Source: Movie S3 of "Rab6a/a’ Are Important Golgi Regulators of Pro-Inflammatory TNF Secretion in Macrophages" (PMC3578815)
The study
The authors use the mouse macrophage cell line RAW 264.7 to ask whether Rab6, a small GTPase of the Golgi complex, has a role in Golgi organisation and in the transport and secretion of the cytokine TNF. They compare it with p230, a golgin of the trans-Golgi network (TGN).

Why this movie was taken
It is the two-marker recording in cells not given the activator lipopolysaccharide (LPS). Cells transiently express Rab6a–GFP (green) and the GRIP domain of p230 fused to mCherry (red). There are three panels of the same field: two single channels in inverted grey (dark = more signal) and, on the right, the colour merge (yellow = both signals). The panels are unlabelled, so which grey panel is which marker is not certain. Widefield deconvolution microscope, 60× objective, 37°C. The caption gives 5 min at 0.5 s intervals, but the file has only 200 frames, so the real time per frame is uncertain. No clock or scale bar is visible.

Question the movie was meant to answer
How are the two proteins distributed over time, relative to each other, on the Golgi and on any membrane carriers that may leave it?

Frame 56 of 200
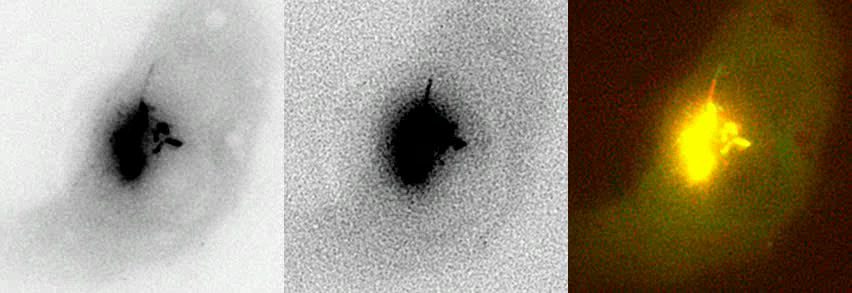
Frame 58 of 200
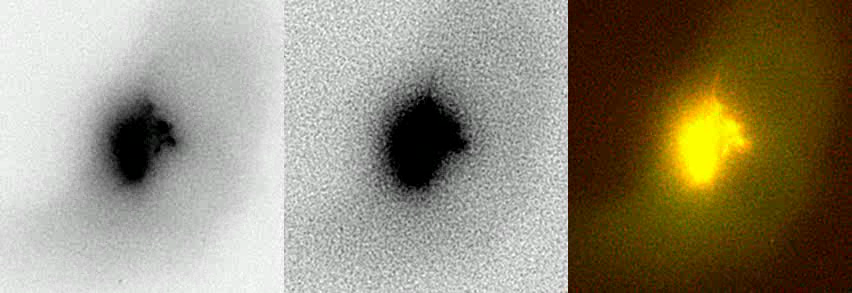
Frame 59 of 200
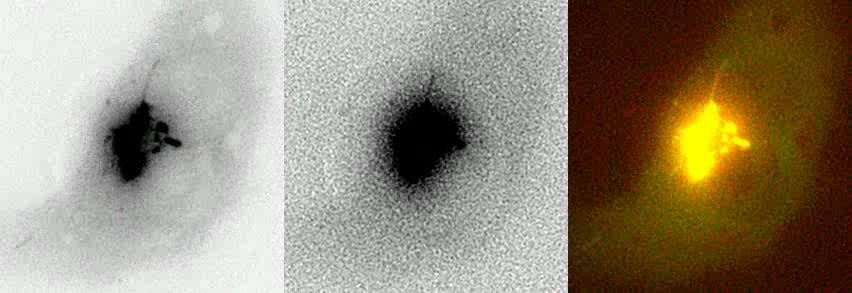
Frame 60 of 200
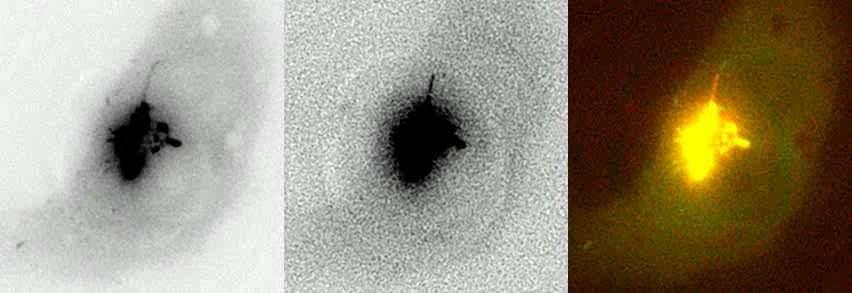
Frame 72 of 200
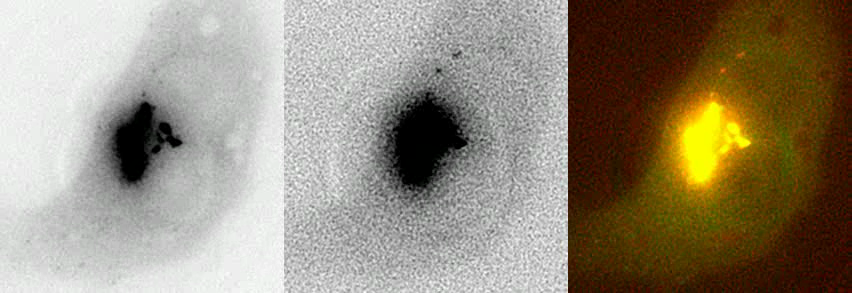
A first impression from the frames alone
Two tubules of similar make-up meet opposite fates: one exports its p230 membrane, the other mostly takes it back. Seen: both tubules have a p230-rich shaft and a Rab6a-rich front. The tip tubule opens a gap behind its p230 segment at frames 65-67, so p230 membrane leaves. The basal tubule loses only its front at 164-165, its shaft stalls for about 20 frames, and it shortens to a stub by about 193. Inference: the position of the cut, near the neck or near the front, may decide whether TGN membrane with p230 is exported or recycled. If the front carries the motor, losing it early would remove the pull and let the shaft retract, which fits the basal sequence. The background does not predict two fates.

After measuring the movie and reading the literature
One Golgi tubule breaks free; another shortens back
In one unstimulated macrophage, one Golgi tubule carrying p230 broke off and became two spots that stayed nearby, while a second lost a small Rab6 spot from its end, stood still and later shortened; the movie does not show that the place of the cut decides which happens.

The tests that would decide the reader's proposal, many tubules of each kind, cutting the front, and imaging motors, cannot be run here. The timing test that can be run goes against it. Everything below rests on one freed and one shortening tubule in one cell.

Both tubules have p230 on the shaft with Rab6 further out. The order is not only a camera delay, since it holds while they are nearly still. Channel identity follows from the merge and Fig. 7B, which shows this tip tubule at frame 61.

The tip tubule grows at 55-57, pauses with its Rab6 front attached, and shows a gap behind p230 at 65-66. By 68 it is two p230 spots that stay close by until about 95-98. It is detached; "exported" is not shown.

At the base a Rab6 spot separates at 164 and moves off. The p230 shaft keeps its length to about 185, then shortens until lost by 196, while the Golgi moves less than 2 px. This part of the description is right.

The cause is not supported. The shaft had stopped at 162, before the front separated, and shortening came about 21 frames after. A Rab6 cap also remained on the shaft and faded only at 179-181, while p230 advanced slightly into that zone. Cap loss before shortening is thus one observation in one tubule. A cut near the neck frees a shaft by definition, so only later behaviour needs explaining.

Elsewhere, three of three shortening tubules examined show no visible front cut: two in S4, by eye and at low contrast, one still bearing a Rab6 spot when short, and one in S6, measured. S6 gives no usable Rab6 front and its cell is weakly green. The S4 upper site has tubules again at 169-171, and automatic tracking there failed, so S4 is weak evidence. A faint p230 spot beside the base at 191-197 suggests that this site may release p230 too.

The source reports distal Rab6, basal p230 and a need for Rab6 in release, but not cut position or shaft fate; Fig. S3 is fixed cells. Attached Rab6 tubules when fission is blocked (PMC5665954) and Golgi tubules that extend, retract, or are cut and collapse to spots (PMC4530959) are known. What remains is a small two-colour example of known tubule behaviour; the cause of the difference is untested.

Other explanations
1. Cut position sets fate; early front loss removes pull and causes stall and retraction (about 6%). FOR: front loss precedes shortening in 1 tubule. AGAINST: p230 shaft stopped 1-2 frames before separation; tip tubule paused with its front on; shortening came about 21 frames later; a Rab6 cap remained to about 178; 3 of 3 shortening tubules elsewhere show no visible front cut. A cut near the neck frees the shaft by definition.
2. Loss of the last Rab6 cap precedes and permits shortening (about 8%). FOR: cap falls at 179-181, shortening from 186, shaft green unchanged. AGAINST: 1 tubule; p230 slightly advances, rather than recedes, as the cap goes; in S4 a Rab6 spot is still present at the end of the shortened tubule at 166.
3. Basal shortening is p230 dissociation (about 7%). FOR: p230 leaves Golgi membrane early in BFA. AGAINST: the end recedes progressively in both channels.
4. Late scission contributes at the base (about 15%, may coexist). FOR: second prong and faint p230 spot at 188-197. AGAINST: spot lies about 10 px to the side.
5. Focus, drift, bleaching, splice as whole cause (about 3%). FOR: defocus at 58. AGAINST: stable Golgi, p230 saturated area does not fall, no duplicate frames.

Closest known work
Nearest overall: PMC3578815 (source, opened): same tip tubule, distal Rab6/proximal p230, Rab6 needed for release. Left as new: only the description of two outcomes in one cell.
PMC5665954 (opened in part): HeLa Rab6 vesicles leave at Golgi fission hotspots; blocking KIF20A or myosin II gives long Golgi-connected tubules; after blebbistatin washout fission occurs along tubules. Same: Rab6 tubules, failed fission leaves them attached. Differs: no p230, no fate rule; Rab6 vesicle movement is assigned to KIF5B, fission to KIF20A.
PMC4530959 (opened in part): Golgi tubules under BFA plus PKA inhibition extend and retract; after washout they are cut and pieces collapse to stable spots. Same: both outcomes, spots as here at 68-98. Differs: drug-treated NRK cells, retrograde tubules, other markers.
PMC7156633, PMC4021352 (title/opening only): motors and tubule scission or tension; leads only.

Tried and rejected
Channel delay as the cause of Rab6-ahead order: rejected, order persists in pauses. Drift and duplicate frames: rejected. Automatic S4 tip tracking: scattered, not used; enlarged montage used instead, by eye. S1: display/focus breakdown at 73-75 makes later fate unreliable. S2 (Rab6 only) and S5 (T27N, captioned as one marker) not opened. S6 shortening was not assigned to T27N: that cell is weakly green (43 against 185 in its neighbour).

